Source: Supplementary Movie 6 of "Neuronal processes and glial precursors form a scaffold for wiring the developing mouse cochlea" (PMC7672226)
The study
The authors use time-lapse imaging of embryonic mouse cochlear explants and 3D reconstructions to study how spiral ganglion neurons (SGNs) extend their peripheral processes from the ganglion toward the organ of Corti.

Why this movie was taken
To follow single processes in region 2 (R2), the developing osseous spiral lamina, 50–100 µm from the ganglion border. The explant is from an ~E15 Neurog1CreERT2;Ai14 embryo, with no tamoxifen; leaky Cre activity makes a random subset of SGNs express tdTomato. Many processes are therefore present but unlabelled, and cell bodies are too far away to be matched to processes. A title card comes first, then a single panel in which labelled SGNs appear dark on a pale background. Confocal imaging at 37 °C, 60x; the paper gives one image every 7–14 min for its movies. Clock in hh:mm, reading 04:40 in the last frame. The scale bar is unlabelled; it is 10 µm in the matching figure. The direction of the organ of Corti is not marked in the frames.

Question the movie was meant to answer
How do individual SGN processes, and their tips, move and change shape over time in this region, and how do processes at different positions compare?

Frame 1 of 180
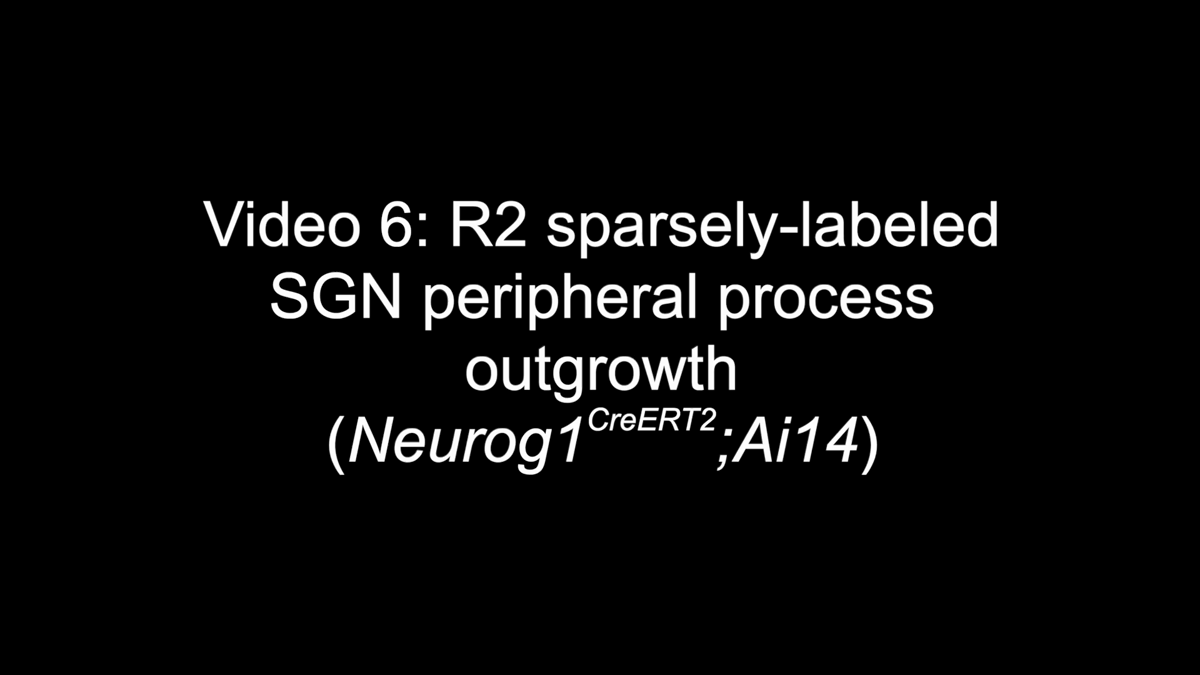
Spiral ganglion neurons (SGNs) are the bipolar neurons that carry sound information from the cochlea to the brainstem. Each sends a central process into the auditory nerve and a peripheral process outward to hair cells in the organ of Corti. Around E15 many peripheral processes are still growing through the future osseous spiral lamina, a territory of mesenchyme and migrating glial precursors where they gather into radial bundles. In growing neurites generally, the growth cone at the tip steers: actin-driven filopodia and lamellipodia explore, adhesion to matrix, glia or other axons gives traction, and microtubules consolidate the shaft behind. Earlier-arriving processes and glia could therefore serve as tracks for later ones.

The experiment follows single processes 50–100 µm from the ganglion. Leaky Cre recombines Ai14 in a random few SGNs, so tdTomato fills their cytoplasm and reveals shaft and tip, while unlabelled neighbours and glia stay invisible. A labelled process that looks alone may thus be running along others. The questions are whether tips advance steadily or pause and retract, and whether tip shape and behaviour depend on position among other processes.

This frame is only the title card, naming R2 and the genotype; no neuron is visible yet, so the processes' starting state cannot be judged.

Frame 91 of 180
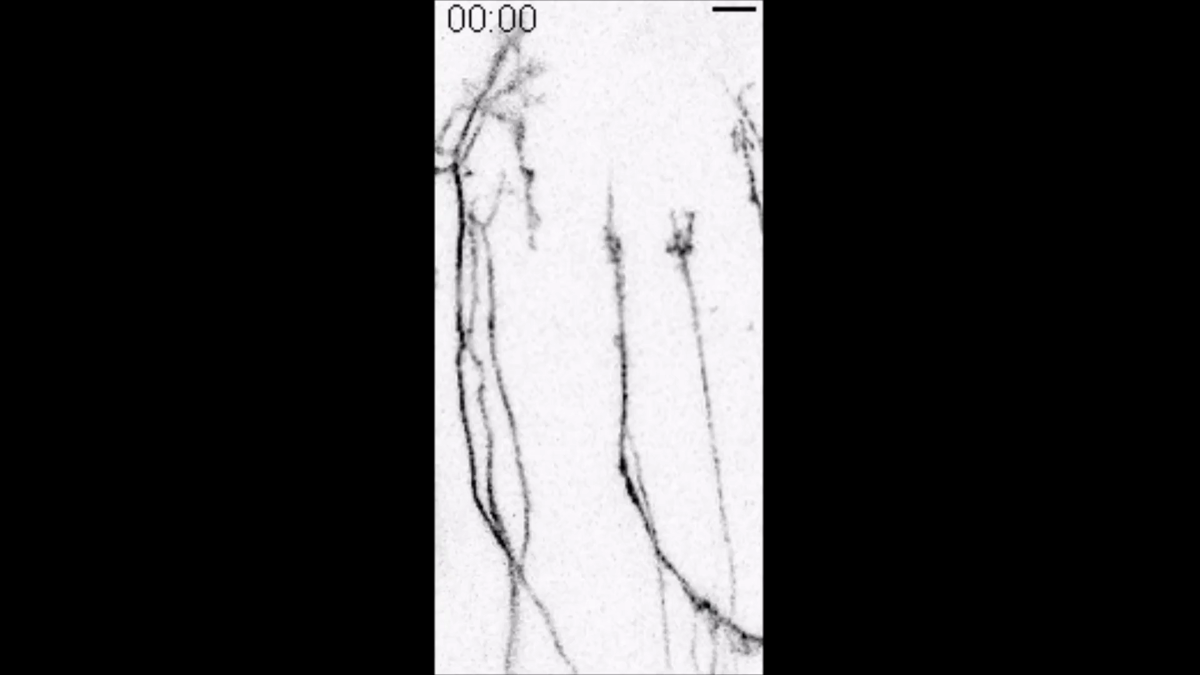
At the start of the recording (00:00), labelled SGNs have already sent long peripheral processes into R2, and several end here in growth cones. The shared direction of these tips is presumably toward the organ of Corti. This is a starting state, so no movement can be read yet.

Two neighbouring tips differ. One thin, nearly straight process ends in a compact growth cone about 6 µm across, with several short, splayed protrusions. The thicker process beside it has a slender tip drawn into a single fine extension roughly 10 µm long. In other axon tracts, streamlined cones often follow existing axons, while broader ones occur in leaders or at pauses and choice points. The same contrast may apply here, but unlabelled axons or glia could be touching either tip.

On the other side, several labelled processes converge, separate and rejoin, consistent with loose fasciculation. They extend farther, into a branched region where individual tips cannot be separated confidently.

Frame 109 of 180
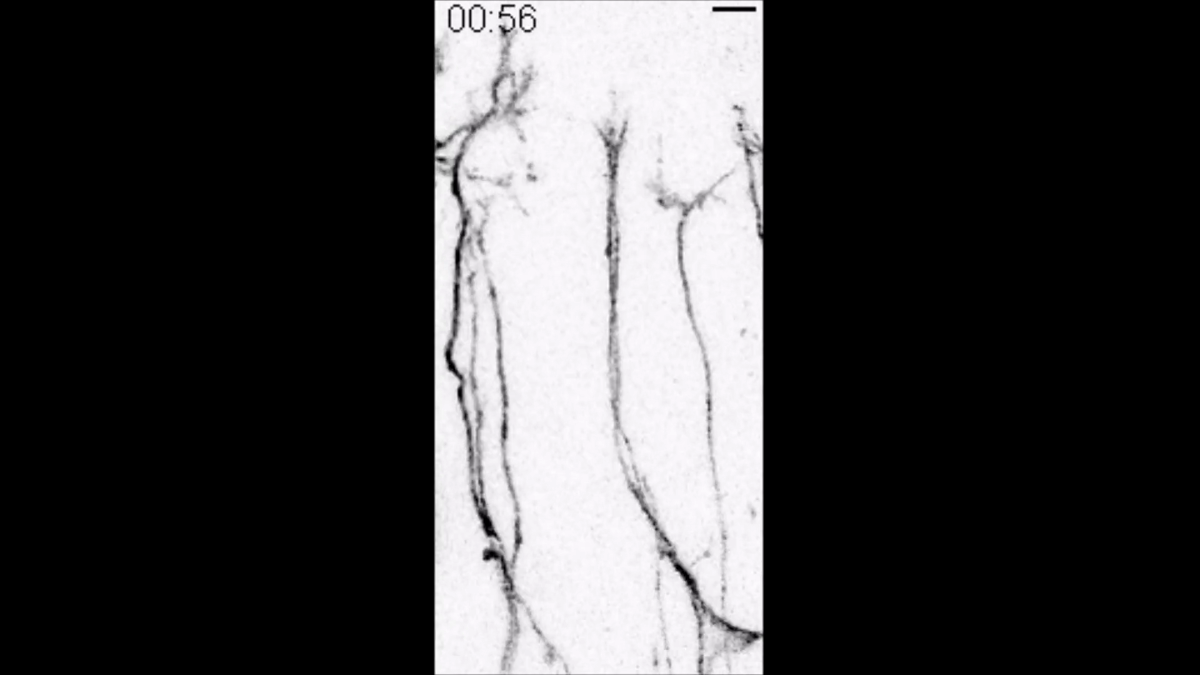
Both isolated tips advance over this hour, but in bursts and with repeated remodelling. The thicker process's leading end moves roughly 15 µm, nearly all in the first half hour, and ends as a splayed fan. Its shaft also resolves into parallel strands, with a side tuft trailing the tip and catching up, so my earlier single "thicker process" is probably at least two SGN processes, one growing along the other.

The thin process gains about 9 µm while its growth cone cycles from compact to forked to slender. By 00:56 it has spread sideways into two arms spanning about 20 µm, one approaching a labelled process beyond it, though contact cannot be confirmed. Slender and broad are therefore passing states of one tip. The spread probably reflects actin-driven sampling at a choice point.

Nearer the presumed ganglion side, a later growth cone rides along the oblique bundle that feeds the paired process. It appears as a dense swelling with side protrusions that moves about 15 µm along the bundle, so a labelled axon probably serves it as a track here.

In the converging group, shafts shift and kink and a hanging side branch thins and breaks up, so established stretches remain mobile too.

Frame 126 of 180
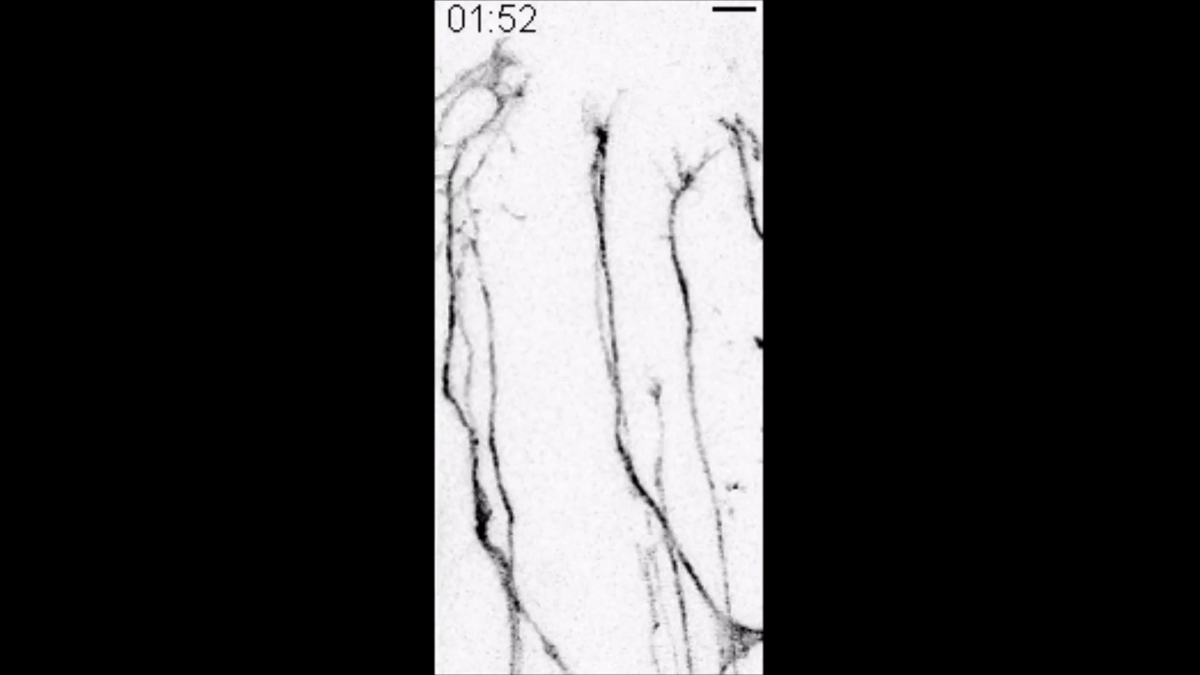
The two isolated SGN tips now mostly explore, while a later process catches up. The paired process barely moves its neck: it throws out two fine, filopodia-like protrusions reaching over 10 µm ahead by 01:24, then pulls them back into a dense tip with a faint veil. That suggests protrusion without lasting adhesion. The lone process gains only about 6 µm and never settles on one shape. The arm reaching toward its labelled neighbour shortens by 01:10, yet a similar one points there again at 01:52, favouring repeated probing over stable attachment.

Between them, the growth cone that had ridden the oblique bundle has left it by 01:10 as a slim process with a small tip, and its cone advances roughly 20 µm by 01:52. Labelled axons are thus a temporary substrate for it; unseen axons or glia may guide it beyond the bundle. At 01:38 a blunt thick end trails the faint leading part: a follower on the same path, or a thinned stretch of one shaft. Fainter processes also climb toward the bundle from the presumed ganglion side, their tips in view by 01:38. Speed thus differs between neighbours, with the compact cone fastest here.

In the converging group, the shaft kink softens and the distal branches open into a loop.

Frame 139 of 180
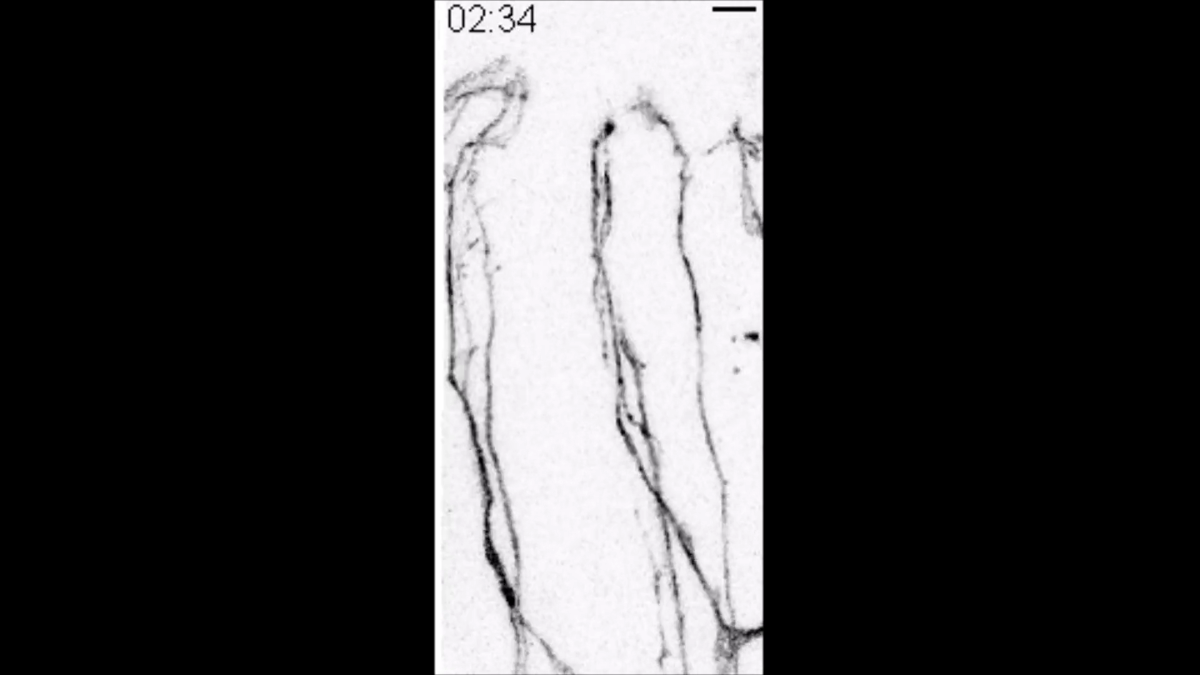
The lone SGN process resolves a choice between two directions. By 02:20 its growth cone has split into two widely separated arms, about 16 µm apart at their ends: one runs up to the labelled neighbour beyond it, the other points toward the paired process. By 02:34 it has a single leading end, only about 8 µm beyond the second arm's earlier tip and curving toward the paired tip. The first arm has separated from the lone shaft, leaving a short stub and a faint strand still beside the neighbour. The second arm thus won; probably it gained adhesion and microtubule support. A faint thread nearly spans the remaining gap to the paired tip, but contact is unproven. The paired tip stays almost stationary and loses most of its protrusions, while its strands loosen.

The slim process forks, then bends against the paired shaft about 12 µm farther on, with a side branch also reaching that shaft. Its departure from labelled axons was therefore temporary, and it may now use that shaft as a track.

In the converging group, a swelling shifts roughly 17 µm back along the shaft, away from the tips, as the shaft straightens. A retracting companion process, a moving varicosity or rezippering of strands could explain this.

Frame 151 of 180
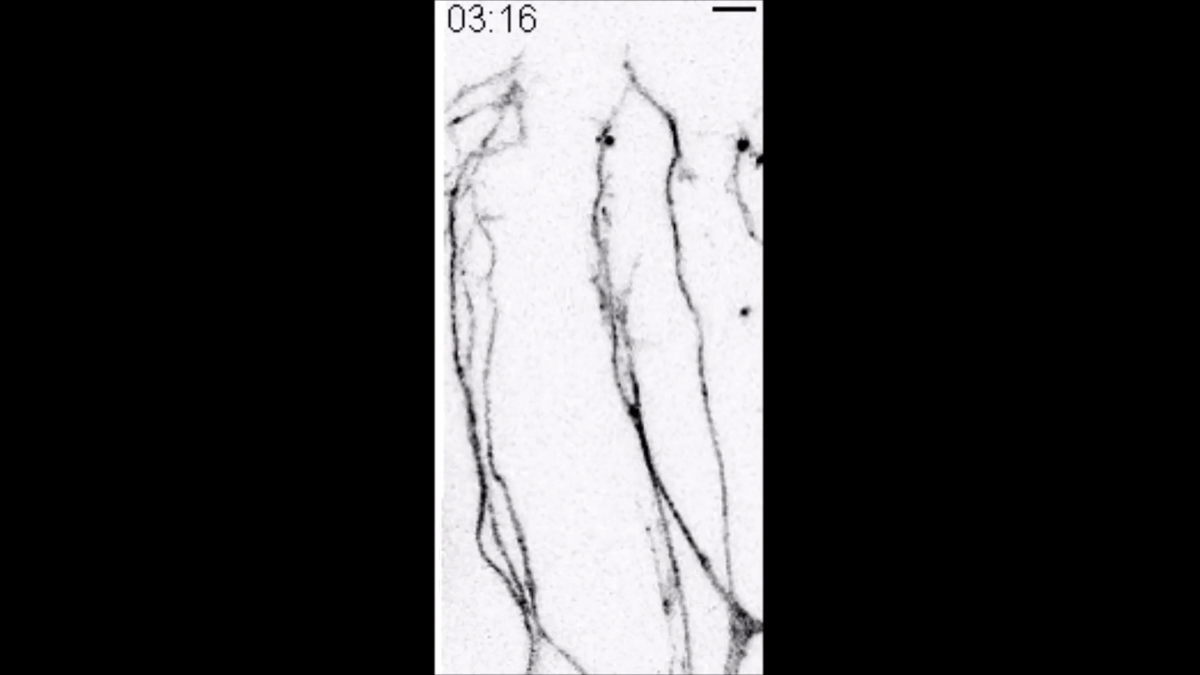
The lone SGN process keeps extending but then stalls: it gains roughly 8 µm by 02:48 and about 3 µm more by 03:02, then draws back slightly. Its broad growth cone sends a side arm back toward the paired tip at 03:02 and has narrowed to a fine point by 03:16, when a faint thread links its distal shaft to that tip. The lone process therefore probably made the thread, and the shaft bending toward that side suggests adhesion under tension.

The paired tip stays put and condenses into round beads, as does the labelled neighbour on the lone process's far side, which loses its side arm. Both probably reflect growth-cone collapse or retraction, though local damage could look similar.

The slim process spreads its cone and advances about 14 µm along the paired shaft, supporting its use as a track. Behind it, its shaft and the oblique bundle merge from a crossing into a joined stretch about 17 µm long. In cultured olfactory axons, such zippering occurs where adhesion outweighs tension [PMC5478281]. The converging group does the reverse: its swelling disperses into three separate strands, favouring rebundling over a single moving varicosity.

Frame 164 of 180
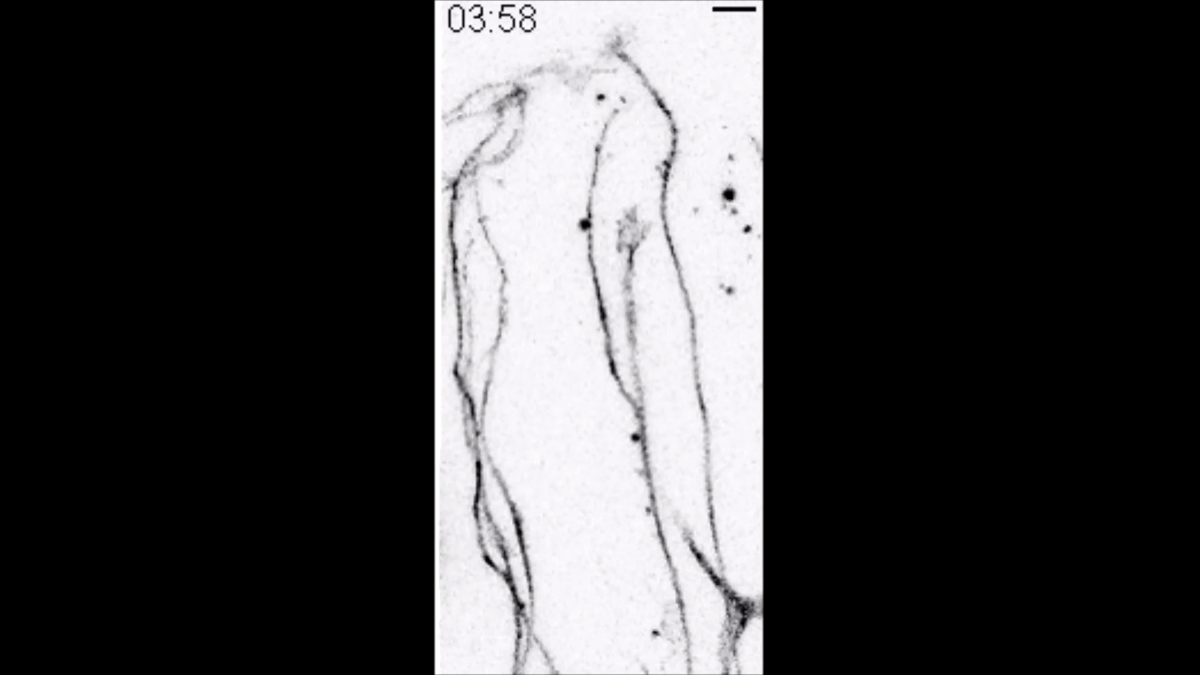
A labelled SGN process disintegrates here while others keep growing. The neighbour on the lone process's far side breaks into scattered round fragments by 03:44, pointing to local degeneration (perhaps explant or light damage) or shedding during retraction, rather than growth-cone collapse alone. The paired process thins and releases round beads but keeps most of its length.

The zippered stretch is also largely lost: between 03:30 and 03:44 the oblique bundle's link to it thins to a faint thread, carrying roughly a tenth to a fifth of its earlier tdTomato signal, beyond a tapered stump. Cytoplasm has drained from it, or most of its strands have retracted, but a thin connection survives. On the presumed ganglion side, a faint late-arriving tip moves back about 7 µm and then fragments by 03:58.

The slim branch detaches distally from the paired shaft, and its tip goes from slender to forked to a broad fan about 17 µm farther on, roughly 10 µm from that shaft. It needs no continuous labelled track, so my track reading holds only locally.

The lone tip gains about 7 µm, cycling from fine protrusions to a diffuse fan. Its thread is gone by 03:30 yet its bend persists, weakening my tension explanation. From the converging group, a faint veil-bearing extension reaches roughly 20 µm toward this tip; contact is unproven.

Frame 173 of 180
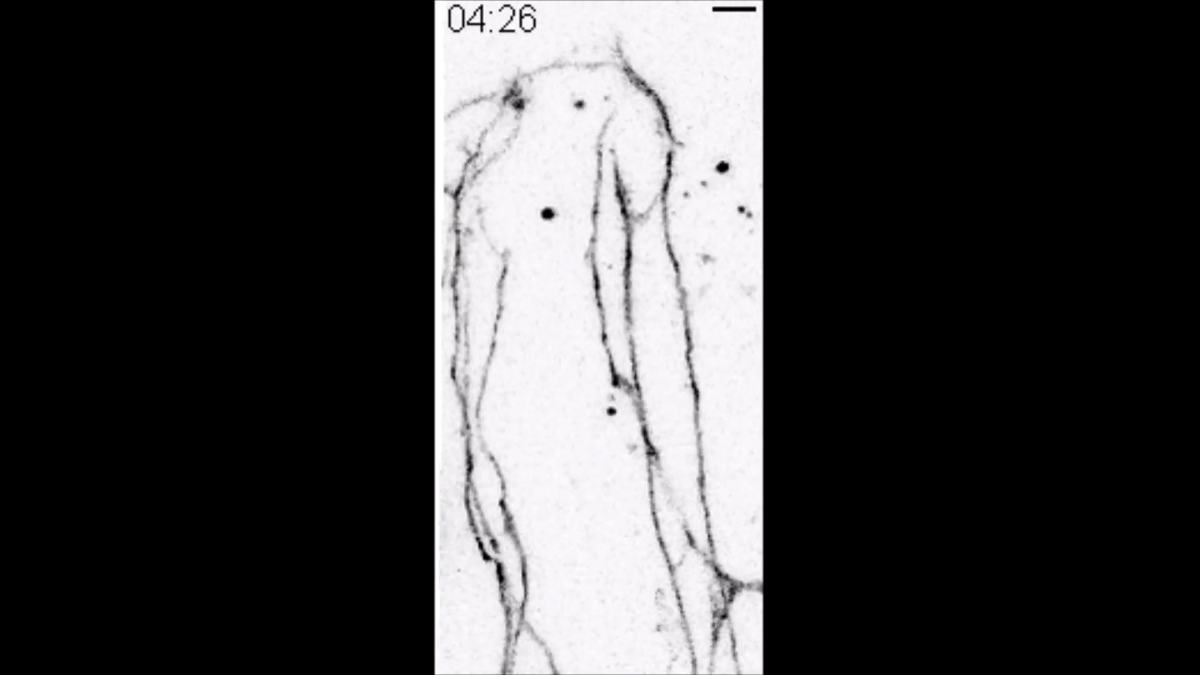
The slim SGN process keeps outpacing its neighbours, and its tip again divides between two labelled shafts. Its fan advances about 5 µm by 04:12, then becomes two fine arms by 04:26: one reaches roughly 10 µm farther toward the paired process, while the other curves against the lone shaft. The lone tip hardly advances, but the extension from the converging group now meets its distal process as a continuous thread. Behind that meeting point, roughly 20 µm of lone shaft has thickened, ending in a spur. Another process may have joined it, though redistributed cytoplasm could look similar.

Nearer the ganglion, the faint thread between the oblique bundle's stump and the shared shaft persists, now leading to a swelling there. It looks like the attenuated remainder of the old connection rather than fresh outgrowth. The stump itself has thinned by 04:26, when a fine side thread runs from it to the slim shaft; whether this is a new protrusion or a stretched contact is unclear. The paired process kinks sharply beside a short bridge to the slim shaft, consistent with adhesion under tension. One converging side process thins distally, suggesting retraction.

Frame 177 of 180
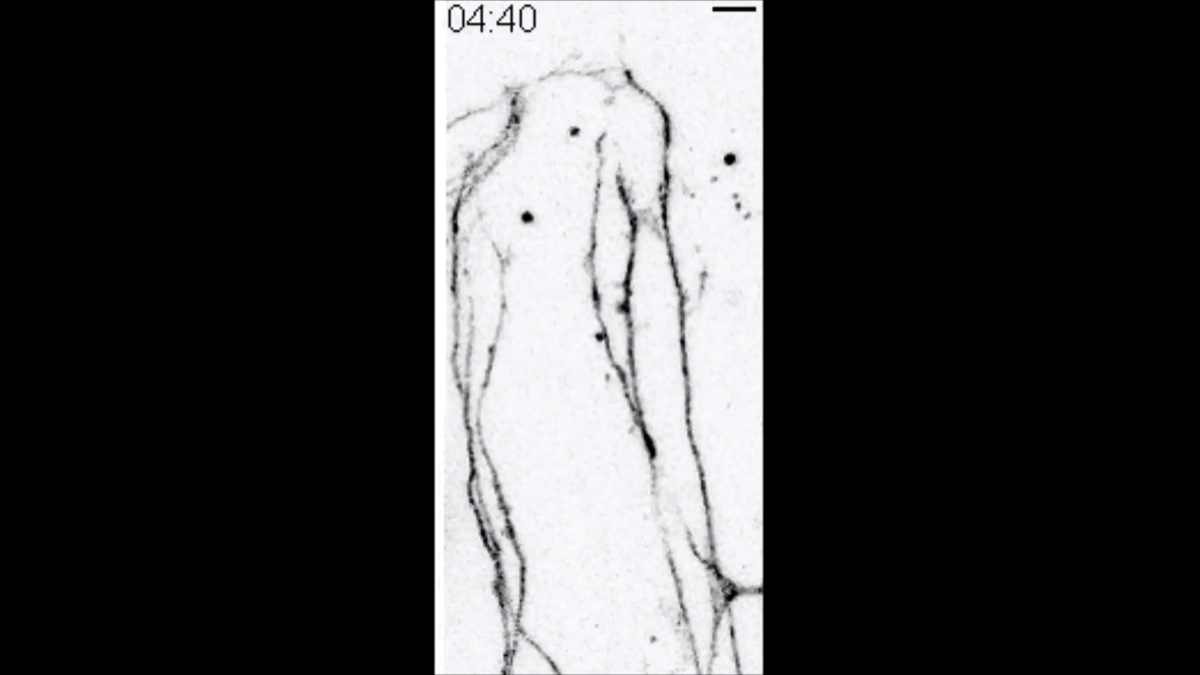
The leading SGN tips end the recording drawing back. The paired process withdraws its fine tip by roughly 5 µm into a short hook, and the lone process loses a similar length of fine protrusion beyond its link to the converging group. The slim process broadens its arm toward the lone shaft into a faint sheet-like veil, probably lamellipodial, while its other arm shortens slightly and a new swelling with fine protrusions appears about 20 µm behind the fork. The paired process's kink is gone: its junction with the slim shaft has shifted about 8 µm toward the presumed ganglion side into a smooth Y. That fits released tension and partial unzipping, so the sharp bridge was a passing state.

Behind this junction the shared shaft fades beyond a dense swelling, much as the oblique bundle did earlier. The lone shaft beside it grows denser at the same time, so general focus loss or bleaching is unlikely; cytoplasm redistribution or the start of retraction fits better, though a local focus shift remains possible. The lone process loses its spur but keeps its thickened stretch and, through a frayed connection, its link to the converging group, whose looped strands draw closer together. A faint side filament now flanks the lone shaft; whether it is a new branch or a remnant of the degenerated neighbour is unclear.

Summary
SGN peripheral processes explore R2 with tips that advance, pause, fork and withdraw, while their shafts bundle and separate behind them. tdTomato shows only a sparse subset, so unseen axons or glia may provide much of the substrate. From 00:00 to 00:56 the two isolated leading processes advanced in bursts; the paired process then made little net progress. The lone process forked by 00:56 and again by 02:20. By 02:34 it had one leading end, and it made no net gain after about 03:00. Meanwhile a slim process rode along the oblique labelled bundle, left it by 01:10, grew beside the paired shaft by 02:34, separated distally by 03:58, and forked by 04:26. Between 03:30 and 03:44 one neighbour broke into fragments and the oblique bundle thinned to a faint thread. By 04:12 an extension from the converging group linked to the lone process. At 04:40 both the paired and lone tips were shortening. Growth therefore appears to combine actin-driven sampling with selective stabilisation, though neither actin nor microtubules were imaged.

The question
The movie answers this partly. It shows clearly that tips change form and speed: the same tip can be slender, forked or fanned (frames 91–139), and advance alternates with stalling. Neighbours also differ by position. The two leading tips probed widely, with arms up to about 20 µm apart: the lone tip gained roughly 40 µm by 03:02 and then stalled, and the paired tip gained roughly 15 µm in the first hour and then nothing net. The slim process, starting from behind, covered roughly 65 µm from 01:10 to 04:26, about 20 µm per hour, and forked narrowly (about 6 µm at 02:06) until it neared the front, where its arms spread to about 15 µm. This fits more exploration at the front and faster growth behind it, perhaps along existing processes, but the slim tip also kept moving as a broad fan away from labelled shafts (frame 164). With one follower, unlabelled neighbours and only R2 filmed, position cannot be separated from individual variation or declining explant health.

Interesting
First, SGN shafts joined and separated: the slim shaft and oblique bundle zippered by 03:16, and the slim–paired junction became a smooth Y by 04:40. In cultured olfactory axons, zippering reflects competition between shaft adhesion and tension [PMC5478281], so both may reshape bundles here after tips pass. The rearrangement is fairly certain, the mechanism is not. Blocking adhesion molecules or laser-cutting one shaft would test it.

Second, a lone tip repeatedly split, and once clearly kept one arm while the other separated from it (02:20–02:34), which suggests competition between arms for stabilisation. I am confident of the outcome but unsure of the cause. Imaging microtubule plus-ends and actin, with low-dose nocodazole, would test it.

Third, compact tdTomato bodies lay away from shafts from about 01:10, well before the neighbour fragmented, and became more numerous from 03:44. One left the paired process and moved about 14 µm in the last 42 minutes. Debris shedding thus began early and was not confined to one dying process. Macrophages are present in mouse cochlear mesenchyme at this age [PMC6817595] and could be carrying debris, as could glia, but free drift is equally possible, so this is a guess. Macrophage and glial reporters, a caspase sensor and reduced light exposure would distinguish clearance, developmental loss and photodamage.

